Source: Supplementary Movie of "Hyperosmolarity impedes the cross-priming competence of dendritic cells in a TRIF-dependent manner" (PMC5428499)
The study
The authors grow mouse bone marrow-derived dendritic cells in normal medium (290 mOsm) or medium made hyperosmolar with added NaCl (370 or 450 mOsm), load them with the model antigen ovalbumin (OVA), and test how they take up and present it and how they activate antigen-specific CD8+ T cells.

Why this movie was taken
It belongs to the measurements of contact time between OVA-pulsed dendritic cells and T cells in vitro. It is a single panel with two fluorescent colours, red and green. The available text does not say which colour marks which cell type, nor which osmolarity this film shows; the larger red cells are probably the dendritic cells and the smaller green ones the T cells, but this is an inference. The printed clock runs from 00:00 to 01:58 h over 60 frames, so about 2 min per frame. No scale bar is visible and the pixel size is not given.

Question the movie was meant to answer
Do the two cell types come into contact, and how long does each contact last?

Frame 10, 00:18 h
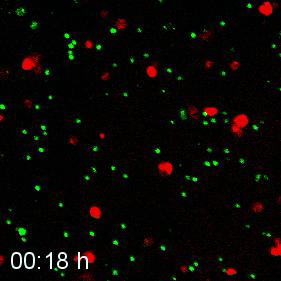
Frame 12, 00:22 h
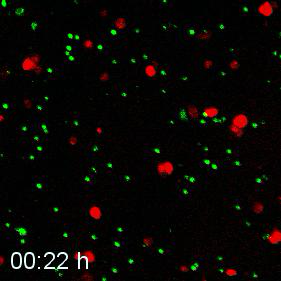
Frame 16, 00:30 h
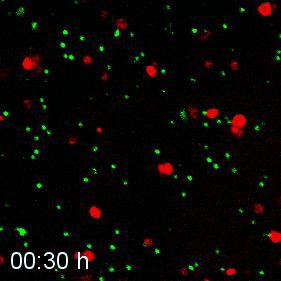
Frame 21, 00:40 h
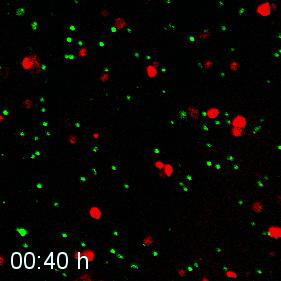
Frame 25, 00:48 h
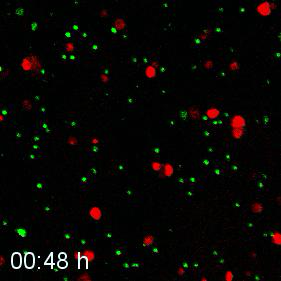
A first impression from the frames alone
A T cell stays with another T cell about as long as the longest T cell–dendritic cell association. Seen: a dimmer T cell hardly moves throughout the film. A brighter one comes beside it at about 00:16–00:18, stays within about one to two cell diameters while moving around it, and separates at about 01:40–01:44, near the time a third T cell appears alongside. This is roughly 80–85 min, similar to the 84–88 min dendritic association, and it weakens my earlier notes that T cell–T cell associations are brief. Inference: two mechanisms fit. One is homotypic LFA-1–ICAM-1 adhesion, with the still cell as anchor. The other is that slow cells simply remain neighbours. At about a third of a diameter per 2 min, an uncorrelated walker moves only about two diameters in an hour, so hour-long proximity may need no adhesion. Contact time would then partly report T-cell motility, which osmolarity could also change.

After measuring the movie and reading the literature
Two T cells linger together, as chance could explain
Two T cells stay near each other for about an hour and a half, with a visible dark gap between them for much of that time, and for no longer than slow cells placed at random in the same film often do, so this single pair does not show that T cells stick to each other.

What could not be tested comes first: there is one film, no control, no blockade and no transmitted light, so the cause of this pairing is untested.

The event is real. The dim cell is one track for 60 frames, and the bright cell lies within 10.1 px of it in frames 10-54, about 90 min. It leaves as a third T cell arrives, far from dendritic cells. But it is not visible body contact for much of that time. In frames 14-38 the centres are 8.9 px apart, against a half-maximum diameter of 3.6 px, and green between them falls to background; they close up only around frames 42-52. The bright cell is mostly parked then, not circling.

Is 90 min remarkable? Keeping all 117 accepted tracks but moving each to a random place, 62 of 100 films contain a T-T episode as long. Of 39 full tracks paired 8 px apart, 17% of draws stay together that long. Among 82 other cells, 25 halt as tightly, 21 of them with no near T cell or DC edge. In 30 cells speed is the same near and away from T cells.

Against this reading: a late test of cells that both move and halt first gave more halting near T cells than chance (4 cells, 3 positive, none negative). In a check, with eight settings, only that strictest setting exceeded its null range, with or without the bright cell; the other seven did not, though all eight means were positive or zero. Spacing of 6-8 px is slightly common (g = 1.36). Power is limited: two injected adhesive pairs are never detected, four in 52% of films, six in all. So widespread adhesion is unlikely, but adhesion of this pair is not excluded. I lowered chance proximity from 85% to 80%. Where the best_explanation field says two settings exceeded the null, read one.

T-DC episodes also do not exceed chance after removing four tracks that failed the colour test, although touching detections are undercounted.

The slide was coated with ICAM-1/Fc, so grip on the floor is a plausible cause of slowness; that is inference. T cells pause without contact on ICAM-1 (PMC5747518), and homotypic CD8 clustering is known (PMC6143661). The paper plots only DC-T times, not significantly different (Supplementary Figure 4). The pair is ordinary; what remains is a caution about chance baselines, for this film only.

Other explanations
1. Homotypic LFA-1-ICAM-1 adhesion with the still cell as anchor (about 14%). For: the bright cell parks near the dim one; close apposition in frames 42-52; the first switching-cell test. Known for activated CD8 T cells (PMC6143661). Against: dark gap in frames 14-38, no excess of long T-T episodes, no general slowing near T cells. Not excluded: the film cannot detect a few adhesive pairs.

2. Link through an unlabelled process or unlabelled cell (about 4%). For: nearly constant separation. Against: two parked cells give the same. Not testable here.

3. Tracking mistake (about 2%). Frame views show one bright cell, with one fast step between frames 48 and 49.

A caveat to all: the cells may lie at different heights; no z information.

T-DC comparison. After the colour filter one T-DC episode of 42 frames or more remains at each of 2.5, 5 and 7 px (maxima 42, 45, 54 frames), none above the matched null. At 2.5 px short episodes are below chance (4 of at least 5 frames; null mean 15, range 8-24), as T-T ones are at 6 px (8; null mean 18.5, range 10-27). Lost or merged detections at touching distance may cause this, so true contacts may be undercounted.

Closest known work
Nearest: PMC5747518 (opened in passages): T cells in ICAM-1-coated microchannels pause spontaneously without cell contact. Same: halting that needs no partner. Differs: human activated cells, confined channels, calcium imaging.

PMC6143661 (opened in passages): activated CD8 T cells form LFA-1-ICAM-1-dependent homotypic clusters in tumours and in vitro. Same: the proposed adhesion. Differs: aggregates of four or more cells with blockade; here one pair with a gap.

PMC3422298 (opened in passages): contact lifetime of migrating MDCK cells falls with substrate adhesivity, motility measured alongside. Differs: epithelial cells, true adhesion.

PMC4855688 (opened in one passage; 500 s threshold from its abstract): in vitro T-DC interactions timed by time-lapse.

PMC3962671 and PMC3803108 (T-T synapses; ICAM-1 aggregates): only titles in a reference list; not openable.

Left as new: only the chance baseline for this one film.

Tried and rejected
Drift, duplicated frames, identity swap: rejected. Excess of long T-T episodes at 6, 8, 10.1, 11.5 px: none. General slowing near T cells: none in 30 cells; near DCs only 7 cells in a check, before the colour filter, too few. Apparent excess of long T-DC episodes (3 of at least 42 frames, 0.8 expected) vanished when 4 tracks failing the colour test were removed; three sites of these were viewed as crops. My first power statement, that roughly four adhesive pairs would be seen, was too strong: 52%. The first switching-cell result did not hold up over other settings.

